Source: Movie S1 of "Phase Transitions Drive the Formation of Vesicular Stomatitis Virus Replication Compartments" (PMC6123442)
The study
The authors film cells infected with fluorescently tagged VSV and examine the physical nature of the cytoplasmic inclusions where the virus makes its RNA, which have no membrane around them.

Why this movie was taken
It is the basic live record of the inclusions in infected cells with no drug added. Vero cells (monkey kidney line) were infected with recombinant VSV whose phosphoprotein P, a polymerase cofactor, is fused to eGFP (rVSV-eGFP-P). Green is eGFP-P, which marks the inclusions; nuclei and cell outlines are not labelled. Single panel; each frame is a maximum-intensity projection of a 3D confocal stack. The caption gives 4 h after infection at the start (a related figure legend says 6 h). One frame every 30 s, 65 frames; the printed clock runs from 00:00 to 32:00 (min:s). The arrows at lower right show the x, y and z axes; there is no scale bar.

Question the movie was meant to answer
How do the shape, position and number of the inclusions behave over time in living infected cells?

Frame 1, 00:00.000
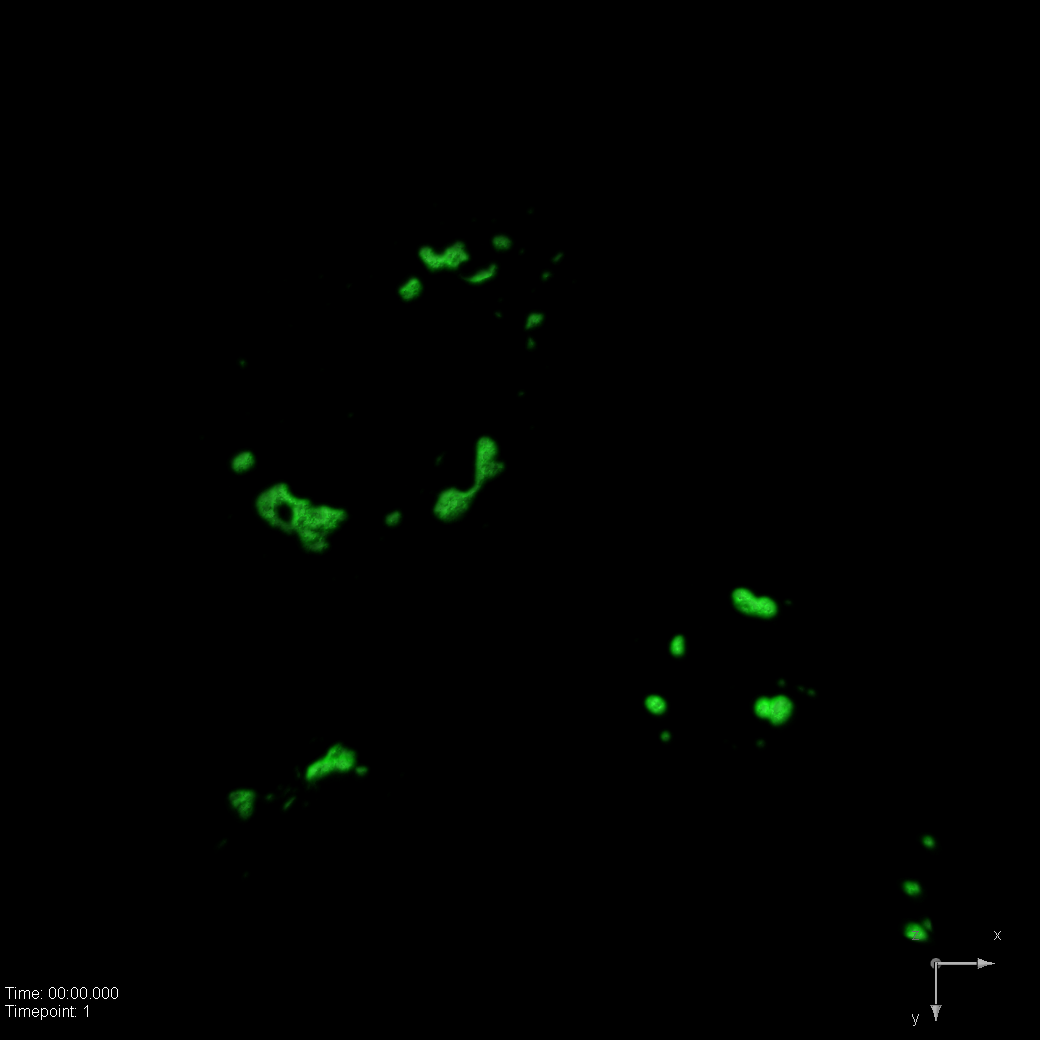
Vesicular stomatitis virus copies and transcribes its negative-strand RNA in the cytoplasm. Its template is RNA coated by the nucleoprotein N; the polymerase L engages that template through P, which also keeps new N soluble until it is loaded onto RNA. In infected cells these components are known to gather in inclusions without a membrane, so something other than a lipid boundary must hold them together. The movie tests what kind of material that is: a liquid should round up, fuse, flow and split, whereas a solid aggregate should keep its shape and contacts.

Hours into infection, eGFP-P is already concentrated in a few large inclusions per cell alongside small puncta, with little visible P between them, although display contrast could hide a dilute pool. The inclusions form separate groups, probably individual cells, some around dark areas that may be nuclei. Their shapes differ: one group has compact, rounded and two-lobed bodies, while another has a sprawling inclusion pierced by a hole and a dumbbell whose lobes share a thin neck. The hole persists through the projection, so P is excluded there, perhaps by an organelle. The neck could mean fusion, fission or stretching by cellular forces; one frame cannot decide.

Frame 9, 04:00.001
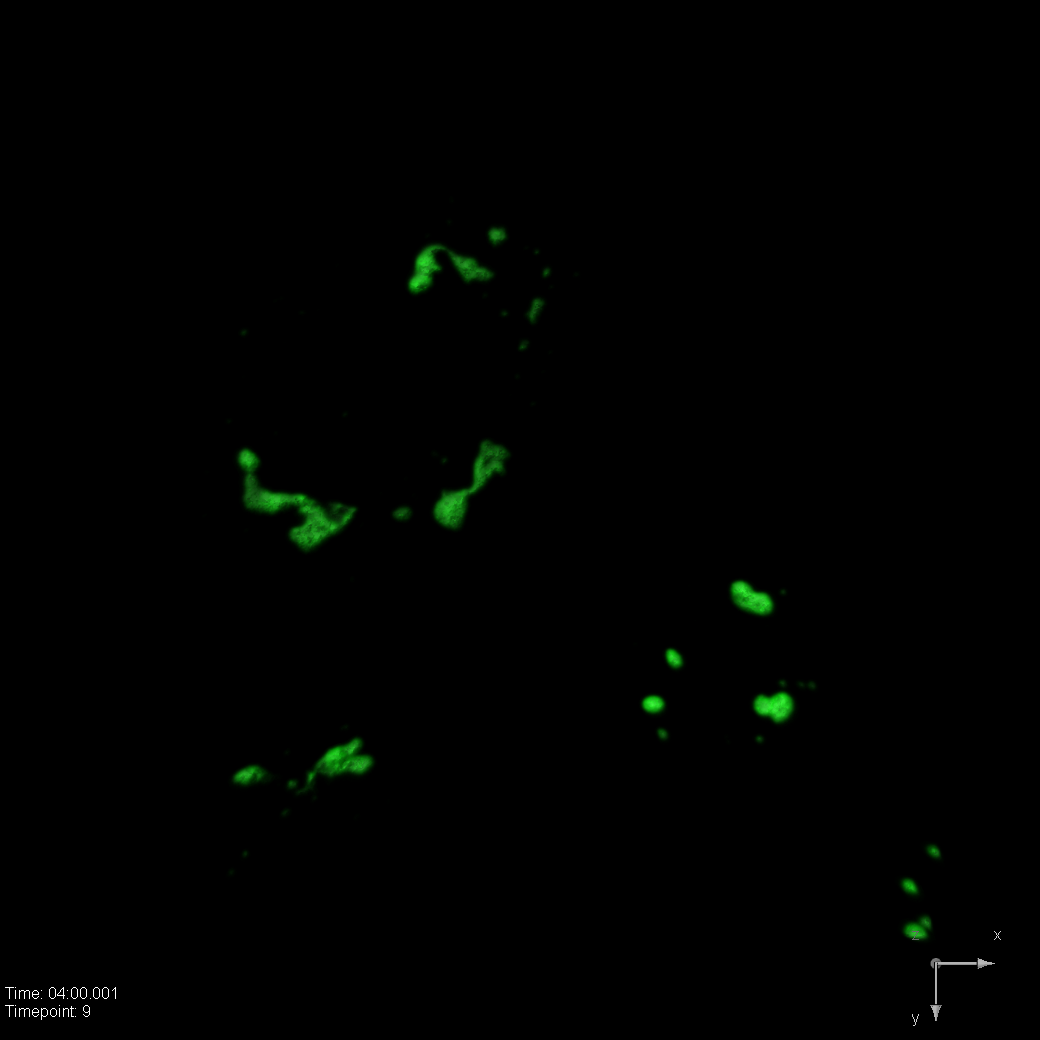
The inclusions in the sprawling group behave like deformable, cohesive material that can join and be drawn out within minutes, which argues against rigid aggregates. Along the far side of the nucleus-like dark area, separate bodies link into one arch by about 2 min; by 4 min its middle has thinned to a strand between two thicker ends. The pierced inclusion opens its hole into a side notch, then extends an arm that meets the small round inclusion beside it. That contact is new, and overlap in depth could mimic it, so full fusion is unproven.

The dumbbell's neck stays thin and unbroken, varying only slightly in width, so it marks neither progressing fusion nor fission. Surface tension alone would round these shapes up, so cytoskeletal forces or moving organelles are probably pulling or squeezing them. In the group below, the main inclusion opens a cleft and becomes forked by about 1:30. In the compact group, the two-lobed inclusions barely change. They may be more viscous, held in place, or simply less disturbed, so liquidity does not yet show equally in every cell.

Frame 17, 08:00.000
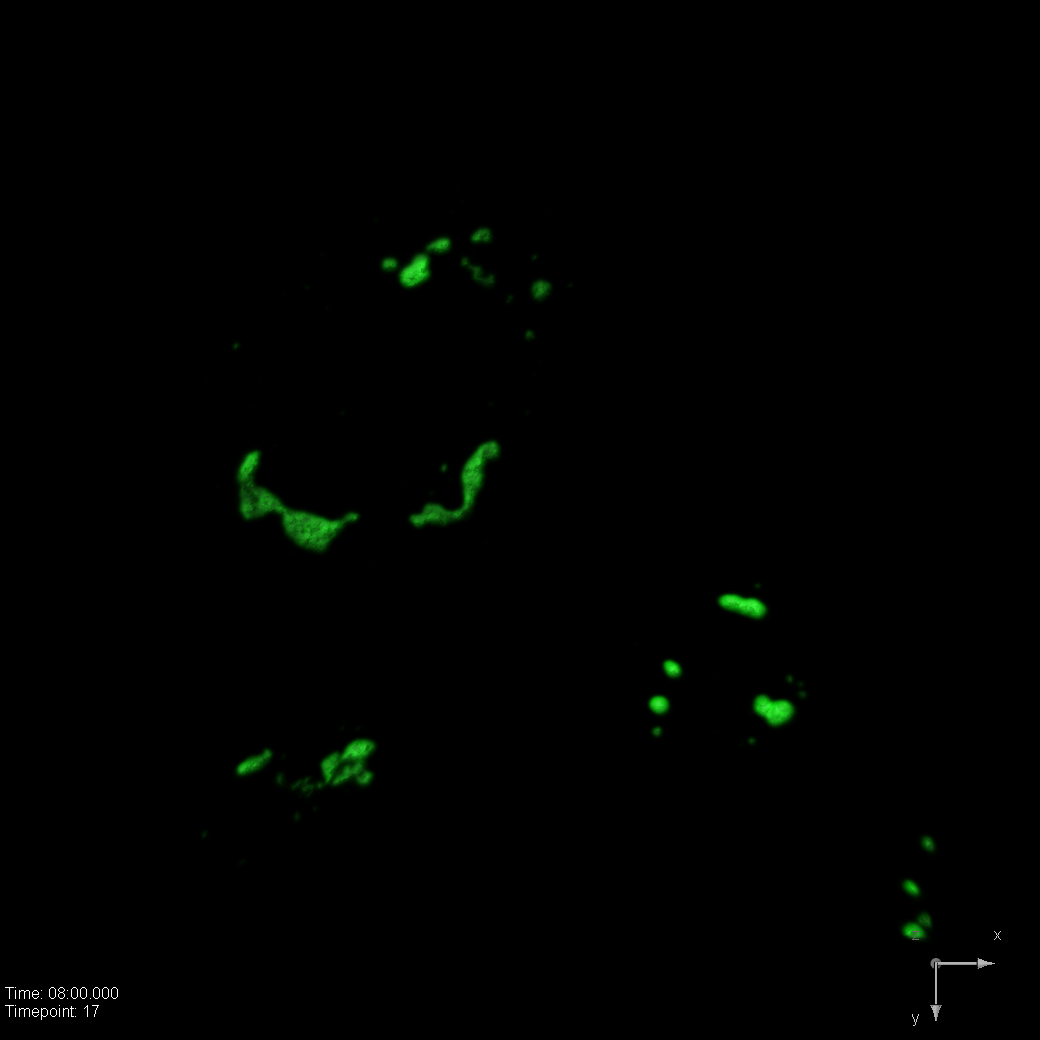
The inclusions in the sprawling group now both split and probably fuse, as a soft, cohesive material would under uneven cellular forces. The arch's thin strand breaks between 4:30 and 5:00. Its brighter side draws out a thread from 6:00 that leaves separate pieces beside a compact body by 8:00, while the other side is drawn into a faint, fragmented string. Thread break-up driven by surface tension, pulling, or both would fit.

The formerly pierced inclusion keeps its new contact: the link to the small round inclusion thins almost to parting at 6:00 to 6:30, then thickens into a broad join by 7:00, which favours fusion. It also fills its notch, pushes out a bud by 5:00 and takes it back by about 7:30. The dumbbell's neck widens by more than half before thinning again at 8:00, and its lower lobe flattens toward a nearby punctum and appears to absorb it, although depth overlap remains possible.

In the group below, an inclusion becomes lobed and gapped, and its tail breaks into puncta. Even the compact group yields somewhat: one two-lobed body becomes a slimmer bar, by deformation or rotation, while the other keeps its two lobes. Resistance to change therefore differs even within one group.

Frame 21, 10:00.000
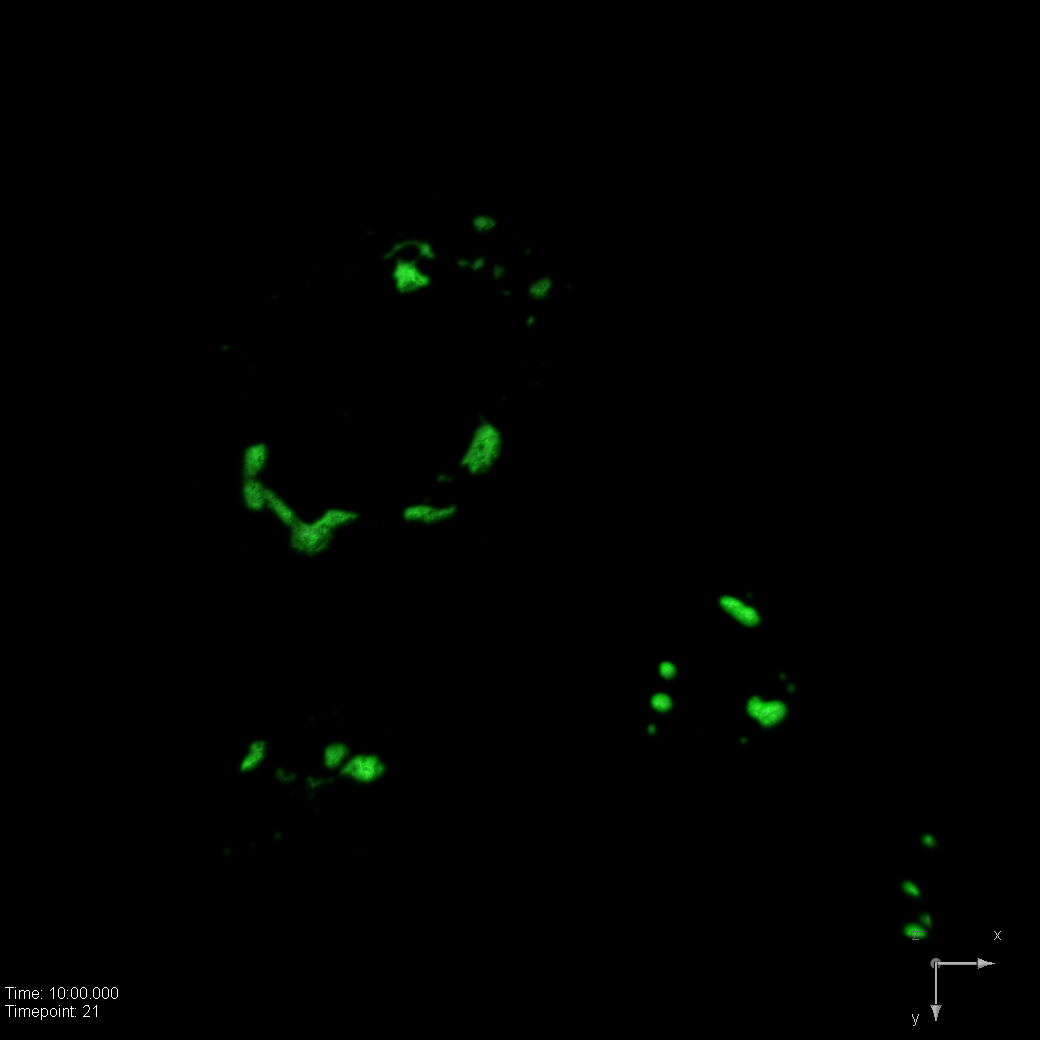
The dumbbell finally divides, showing that inclusion material can be drawn into a fine thread and then separate. Its neck narrows by 9:00 and breaks between 9:30 and 10:00. The upper lobe contracts into a compact oval, while the lower becomes a flat bar. Specks remain between them, either thread remnants or the punctum that had lain beside the upper lobe. Retraction into the oval fits surface tension; the bar suggests that external forces also act.

In the group below, the gapped inclusion closes by 8:30, then resolves into two bodies, one rounder and brighter, probably because its material is now thicker in depth. The formerly pierced inclusion instead stretches its neck into a longer, unbroken bridge. Near the nucleus-like dark area's far edge, small pieces join into an arc curving over a dark gap, perhaps material draped around an organelle. The compact group mostly tilts and keeps its shapes, so deformation still differs between cells.

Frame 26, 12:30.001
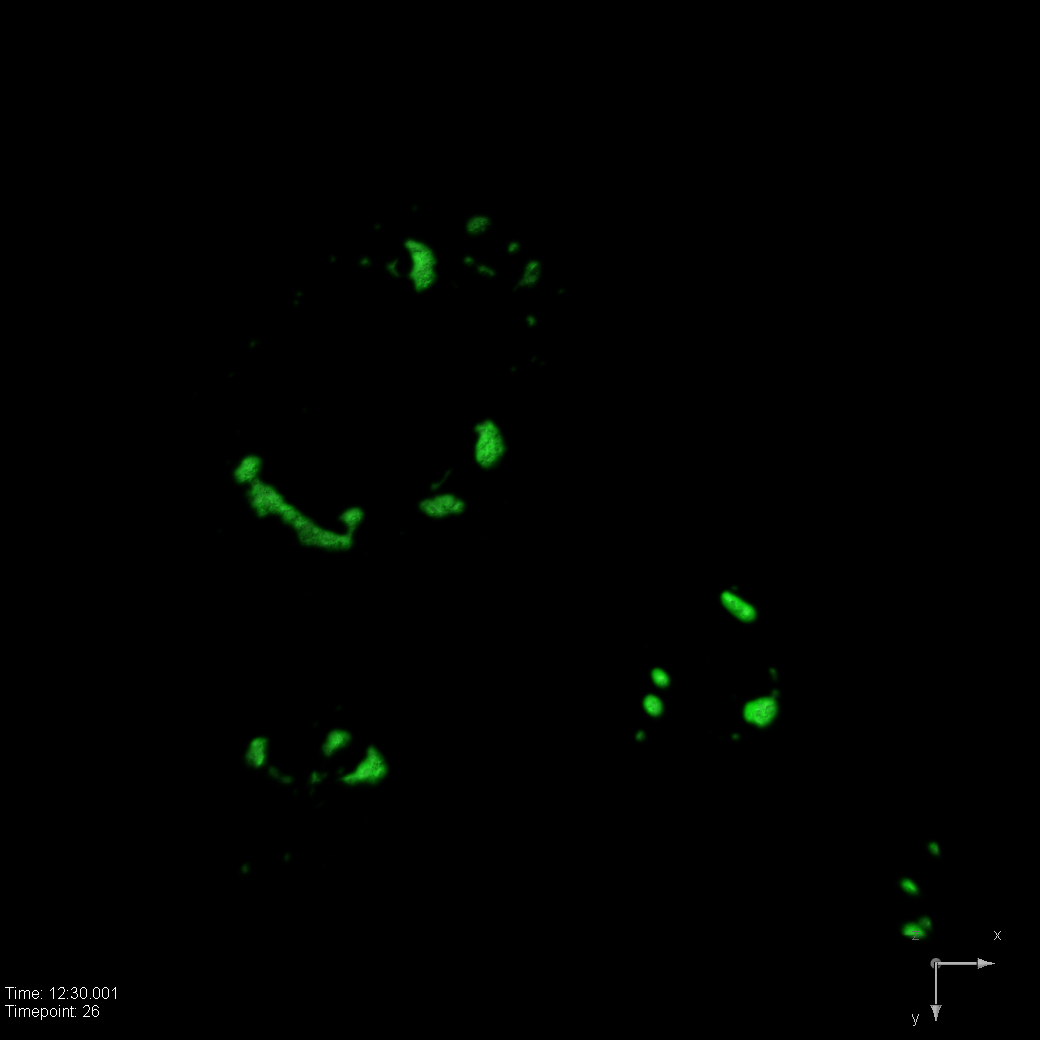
The sprawling group breaks and remakes one connection within two minutes, so a split here need not be final. The small round inclusion that had joined the formerly pierced body is drawn to a faint link at 10:30, lies fully apart at 11:00 and 11:30, touches again at 12:00 and has a broad join by 12:30. The long bridge also thins close to parting at 10:30, then thickens into a continuous band, probably by inflow from both ends, while its far arm becomes a knob on a thin neck. The dumbbell's daughters stay apart: the flat one thickens into an oval, while the other closes a transient hole by 11:30 and takes in a bud seen at 12:00.

The arc near the nucleus-like area's far edge reshapes into a crescent cupping the dark gap. An excluded organelle would fit, but so would inclusion material looping around plain cytoplasm.

In the compact group, the last two-lobed inclusion smooths into a nearly round body by 12:00 to 12:30, as slow relaxation under surface tension would predict, although rotation could hide a lobe. Its two small round neighbours touch at 11:30 and part again without merging, perhaps because they lie at different depths. The bar stays elongated, so something may hold it in that shape.

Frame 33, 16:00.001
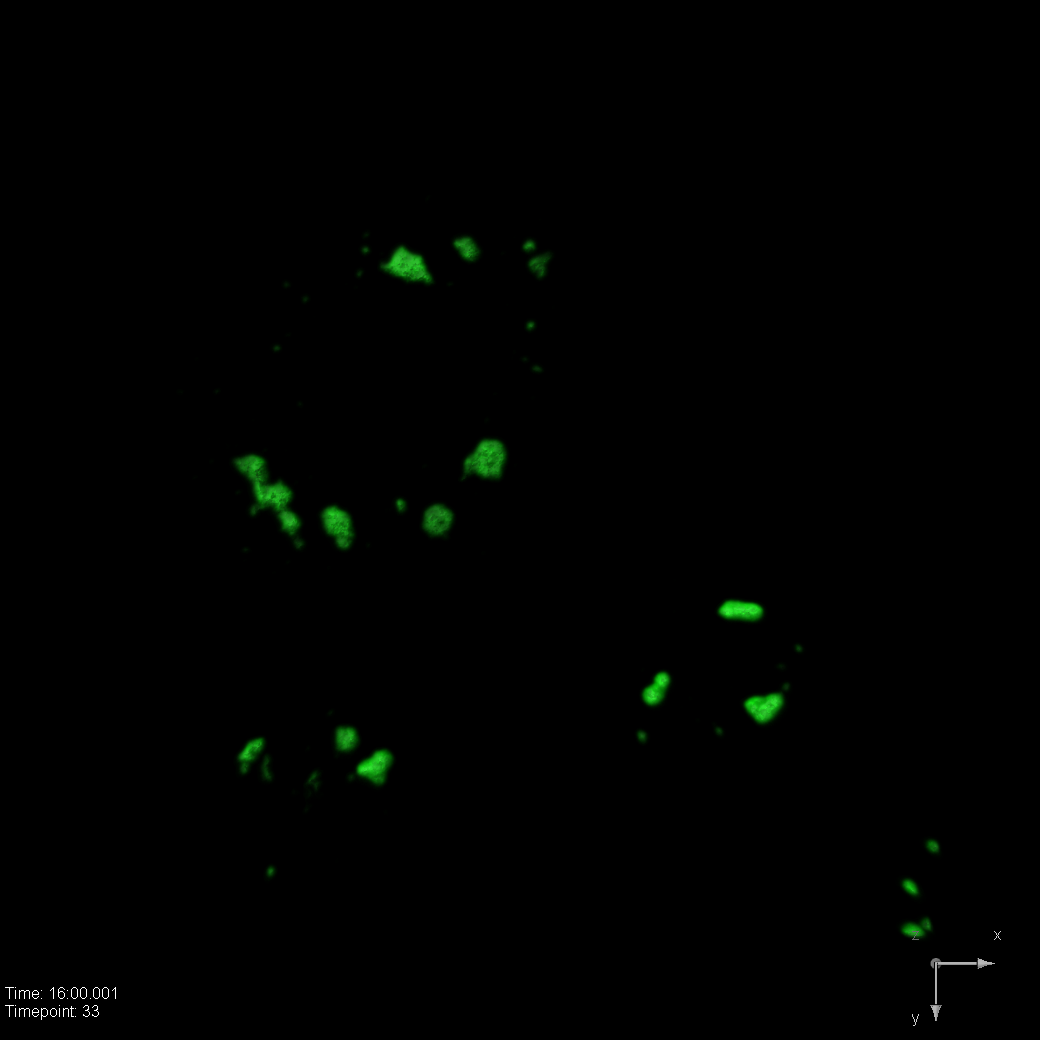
The sprawling cell shows thread break-up followed by rounding, a sequence expected of a liquid with surface tension. The long band necks to a barely detectable thread by 14:30 and is parted by 15:00, then its hooked far piece breaks again by 15:30. The larger product contracts into an oval. The smaller one meets the near side and by 16:00 shares a broad contact with it, lengthening the lobed chain, so freshly broken material probably fuses with another body within a minute. The dumbbell's flat daughter is drawn into a tail by 13:30 and sheds the tip by 14:00; the tip shrinks to a punctum and the parent becomes nearly circular by 16:00. Its sister sends out thin spikes and takes most back, so cellular forces probably stretch material that then relaxes. The crescent fills into a wedge, and its dark gap disappears, perhaps because an organelle moved away or a loop closed.

In the compact group, the two small neighbours touch at 13:00, part, and from 14:00 stay together with a waist, suggesting slow fusion, although adhesion or depth overlap remains possible. The body that looked round at 12:30 is notched again, so that rounding was not lasting relaxation; rotation or renewed deformation is likelier.

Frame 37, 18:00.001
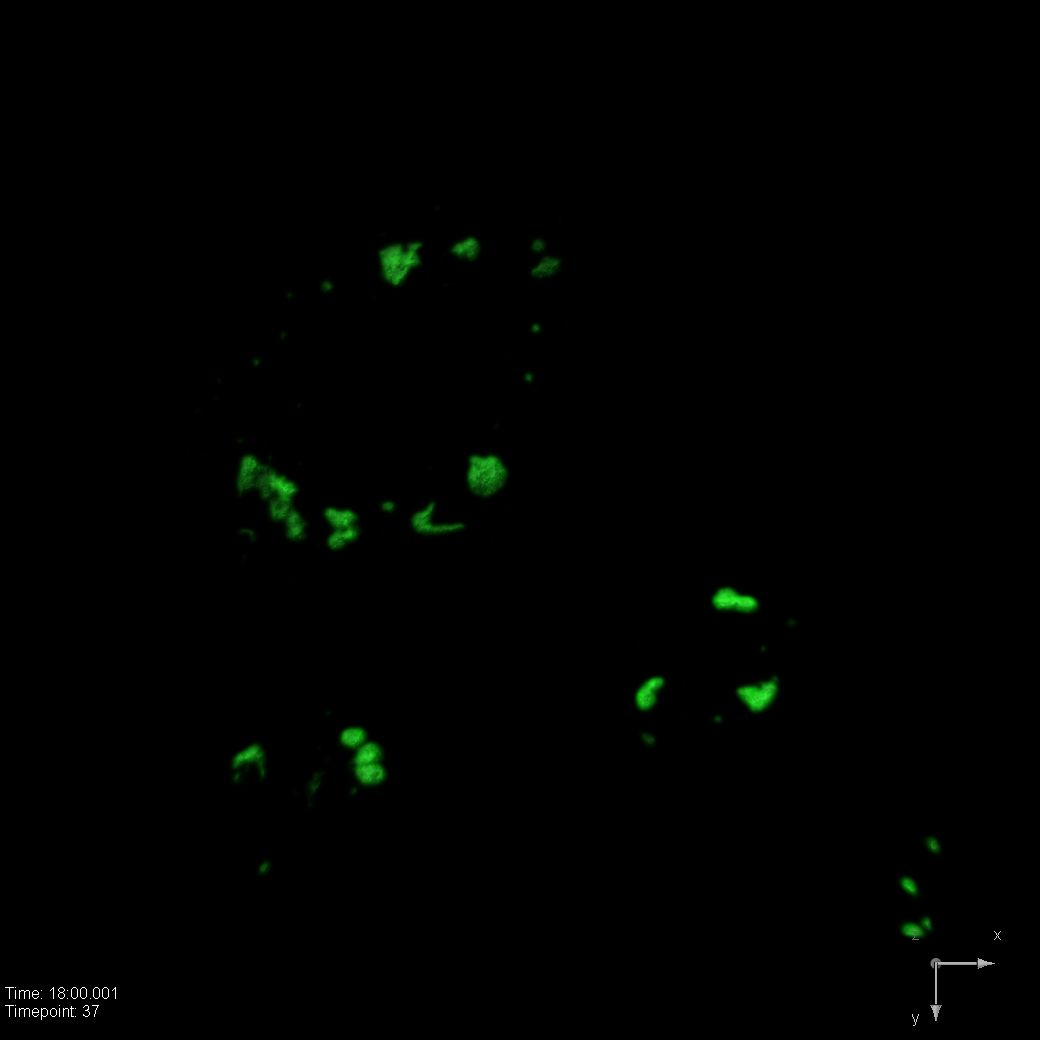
In the sprawling cell one inclusion is drawn out of round while its neighbour relaxes, probably because local forces now outweigh surface tension in the first. The dumbbell daughter that had become circular grows a tail by 16:30, hollows on one side by 17:00 and is a thin, two-armed hook by 18:00, so roundness here is a temporary state. Its sister pulls in a side lobe and becomes nearly circular over the same interval. Such opposite behaviour so close together suggests local pulling or an organelle pressing in, rather than a change in the material throughout the cell. The nearby oval similarly opens a hole by 17:00 and becomes a notched, lobed body.

In the compact group, the joined pair loses its waist by 17:00 and stays one body as it bends, which strengthens the case for fusion. The bar gains a waist, so it is probably not rigid, although rotation could contribute.

In the group below, a cleft deepens until one inclusion looks like two touching round lobes; separation remains unproven. Two strands beside them join into an arch.

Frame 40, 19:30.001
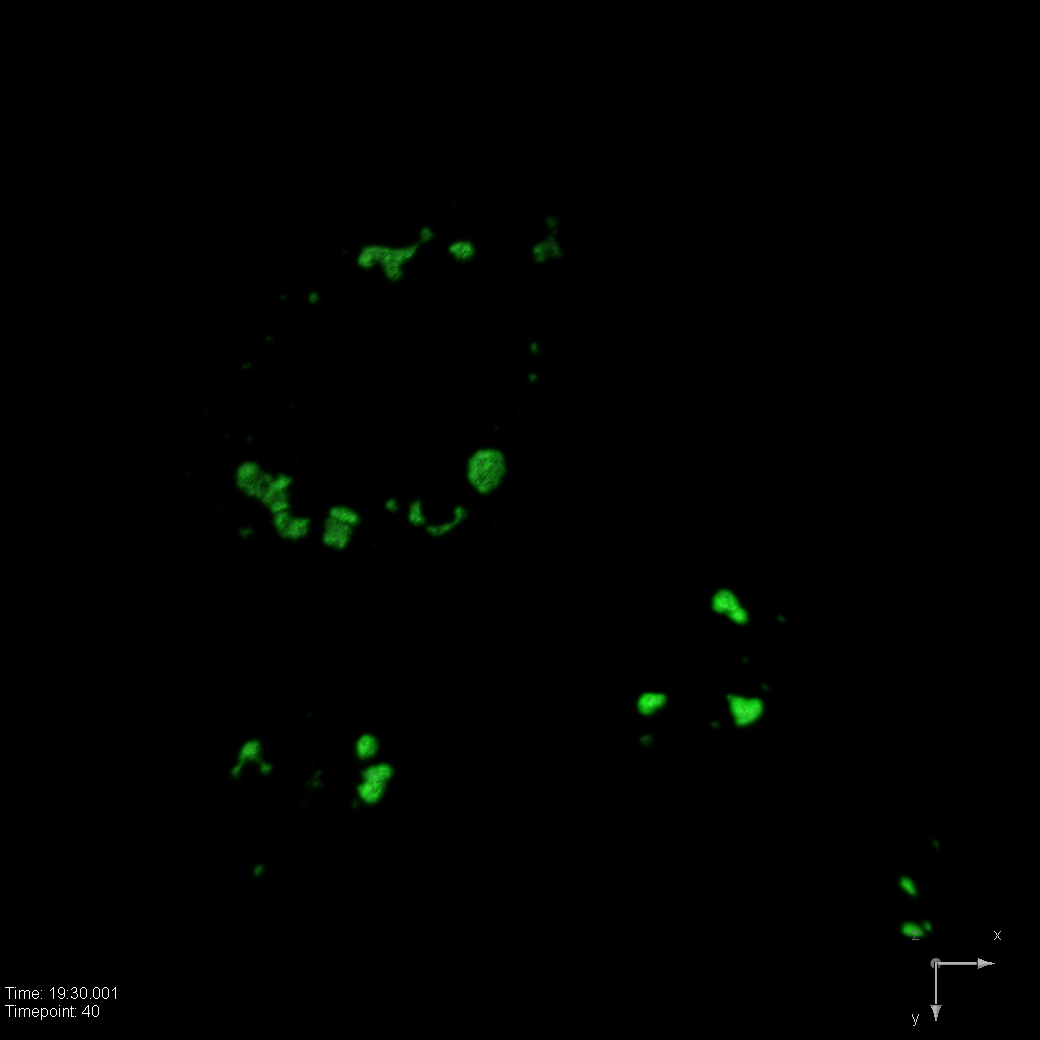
The sprawling cell stretches one inclusion to breaking while its neighbour recovers its shape. The thin hook wraps around a dark gap, and P-containing material appears to flow into its far end by 18:30, leaving a weak stretch that parts by 19:00. The two pieces still outline the gap and do not round up, so an organelle or a continued pull probably holds them curved. Its near-circular sister is squeezed out of round at 18:30 and 19:00, then becomes a smooth, slightly elongated oval by 19:30, consistent with surface tension restoring it once a brief force eases. Across the dark area, another inclusion spreads into a branched bar with a small knob on a thin neck.

In the compact group, the bent body that probably arose by fusion shortens into one stubby mass without separating again, as expected if its contents have merged.

In the group below, the cleft between the two touching lobes becomes shallower, which argues against completed fission, although rotation could contribute. The arch beside them collects material at its feet, resembling early beading.

